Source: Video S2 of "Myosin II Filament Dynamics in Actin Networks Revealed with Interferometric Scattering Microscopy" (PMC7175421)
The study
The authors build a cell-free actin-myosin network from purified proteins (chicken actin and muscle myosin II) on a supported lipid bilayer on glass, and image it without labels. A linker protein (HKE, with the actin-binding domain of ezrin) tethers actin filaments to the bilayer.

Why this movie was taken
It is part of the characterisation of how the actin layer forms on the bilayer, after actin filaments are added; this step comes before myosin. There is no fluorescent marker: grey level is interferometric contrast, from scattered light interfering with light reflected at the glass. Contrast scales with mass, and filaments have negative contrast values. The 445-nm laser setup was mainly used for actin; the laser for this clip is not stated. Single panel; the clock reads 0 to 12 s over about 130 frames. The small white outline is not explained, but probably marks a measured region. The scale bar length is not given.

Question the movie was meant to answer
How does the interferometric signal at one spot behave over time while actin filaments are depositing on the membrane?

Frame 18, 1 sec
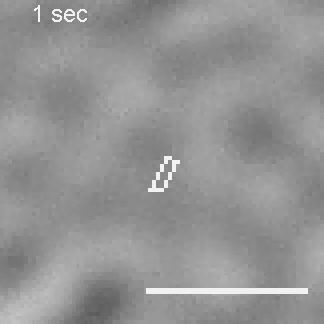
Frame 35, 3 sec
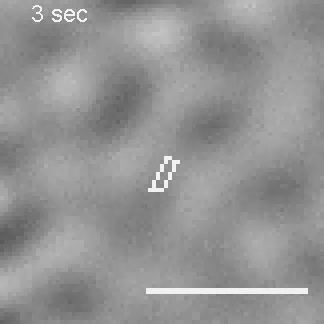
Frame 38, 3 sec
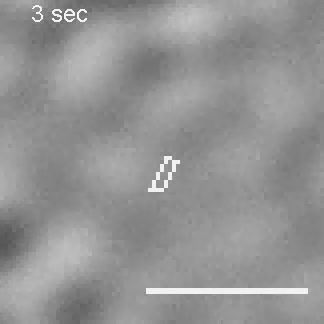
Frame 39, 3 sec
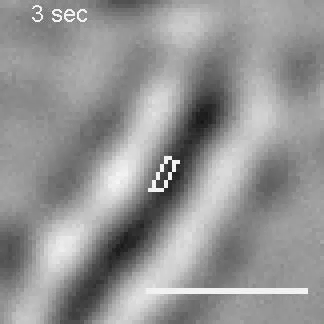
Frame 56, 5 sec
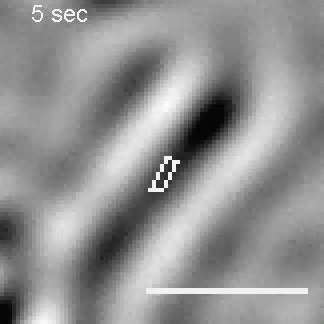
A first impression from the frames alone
Each landing seems to follow repeated visits along the same path: filaments may be caught by one part and then lie down. The three abrupt arrivals each seem to have a forerunner. Before the first filament lands (frame 39), a striped bright and dark patch of similar slant recurs near the field edge on its later path (frames 8-18, 26-30, 35-38). In frame 38 its bright part already lies almost where the first filament's bright flank is one frame later. An edge object on the crossing filament's path recurs from about frame 39 until that filament lands at about frame 100. Around frames 61-67 a bright band sits close to the flank position that the corner filament takes up at frame 85. Inference: part of a preformed filament may hover at, or be weakly held by, the bilayer for seconds while the rest searches above it, and then the whole length drops or zips down within about one frame. Arrival would then be a two-step process of slow partial contact followed by fast full contact, not a single collision. The notes raise this for individual events but not as a shared pattern. Three events in a cropped field, matched partly by eye, are weak support.

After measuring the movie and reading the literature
Filaments don't consistently preview where they will land
Striped objects flicker at the edge of the view before actin filaments land, but across three landings they do not consistently match the later filament and often look like neighbours; one landing of three leaves room for an end being held first.

The tests that would decide this (following the objects outside the crop, many landings, a faster camera, changed linker density) cannot be run on these files. What follows rests on three landings in one movie.

Actin filaments settle abruptly on a linker-coated bilayer at frames 39, 84 and 100. The first reader proposed that each was announced by an object visiting the same path, as if one part were caught first and the rest then lay down.

The edge objects are real: before frame 39 the lower-left corner fluctuates up to three times its quiet level. Whether they are the later filament is another matter. Of eight windows tested along the future paths, three are darker than 95% of random lines and five are not. That is more than chance, but the windows disagree with one another. In frames 24-30 the dark core lies 0.23 um off, giving the wrong sign. In frames 35-38, the best match, the object's own core is about 0.5 um off the path, and a dark spot stays there after the landing. Similar shapes recur beside the landed filament at frames 58-61. Neighbouring filaments moving in and out of a 1.9-um crop is the simplest reading, but an inference. Against it stands a faint pre-image of the first filament away from the edge, at the 2-4% level, uncorrected.

The corner filament's final pixels stay near baseline from frame 63 to 80. A hint at frames 81-83 (4%, uncorrected) could be a brief precursor, not seconds of visiting.

The crossing filament is the best case. An edge object is present in all nine frames 91-99. A separate filament staying in place should add to the new one, as happens where the crossing filament overlies the first (adding wins in every bootstrap). In the outermost columns the old profile shifts instead of adding; the next three columns are undecided. The object is offset by about 0.1 um and tilted differently. Its edge site is occupied in 79% of frames 39-99, and its recurrence lapses at frames 79-85, so coincidence is easy.

None of the three other movies opened shows fresh deposition at this rate. The paper, in Fig. S1E,F and text, reports contrast steps and not pre-landing contact. Short ezrin-actin bonds and sweeping microtubule tips make end-first capture plausible in general; they do not test it here.

Verdict: a shared two-step pattern is not supported in these three landings. An end-held landing remains possible in one of them, at roughly one in four or five; mechanism untested.

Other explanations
1. Partial contact then whole-filament drop in all 3 landings: about 5%. For: 3 of 8 windows match. Against: f24-30 phase mismatch, persistence past f39, corner at baseline f63-80.
2. The same in the crossing landing only (1 of 3): about 25%. For: object in 9 of 9 frames f91-99, then shifted rather than doubled at x0-3. Against: about 4 px offset, tilt 164-169 degrees before and 176-180 after f103, x3-6 undecided, 79% background occupancy, no line excess in 4 of 4 windows.
3. Noise, filter fringes or video compression for the weakest matches (f61-67 band, faint f25-38 pre-image): about 15%. For: the f61-67 band runs parallel to the first filament, whose sway alters the difference image; 2-4% uncorrected. Against: edge objects reach 3 times the quiet s.d.. Compression was not tested.
4. A filament hovering above the surface with reversed contrast (bright core, f8-14): below 10%, untested.
Rivals 2 and 3 can hold together with the main explanation, so these do not sum to 1.

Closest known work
Nearest opened: PMC7175421 (source): the same landings, reported as contrast steps; pre-landing contact not analysed.
PMC9355349 (opened, passages): single ezrin-actin bonds last about 0.13 s at zero load, multi-ezrin contacts tens of seconds; optical trap, no filament landing.
PMC6510761 (opened, passages): microtubule tips sweep and are caught by further kinesins, with transient contacts along the length; different filament, motor-driven.
PMC7616522 (opened by keyword): actin-bilayer reconstitution; no landing mechanism found by my terms.
PMC6432221, PMC7023455 (not opened): adsorption theory.
Left as new: nothing established; only the untested possibility of an end-held landing at f100.

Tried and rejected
Unsigned RMS on the first path: 8.9 against a random median of 6.0, 11% as high; no clear excess, but above median. Crossing line averages: no excess, yet insensitive to a short edge segment. A fixed-position additivity test gave a strong contrast (53 against 6.5) that shrank once shifts were allowed, so it is not relied on. Frame-jump search of mmc4 and mmc5: no usable deposition event. Shape matching by one lower-left template: high scores occur in many frames before and after landing, so it shows similarity, not identity.

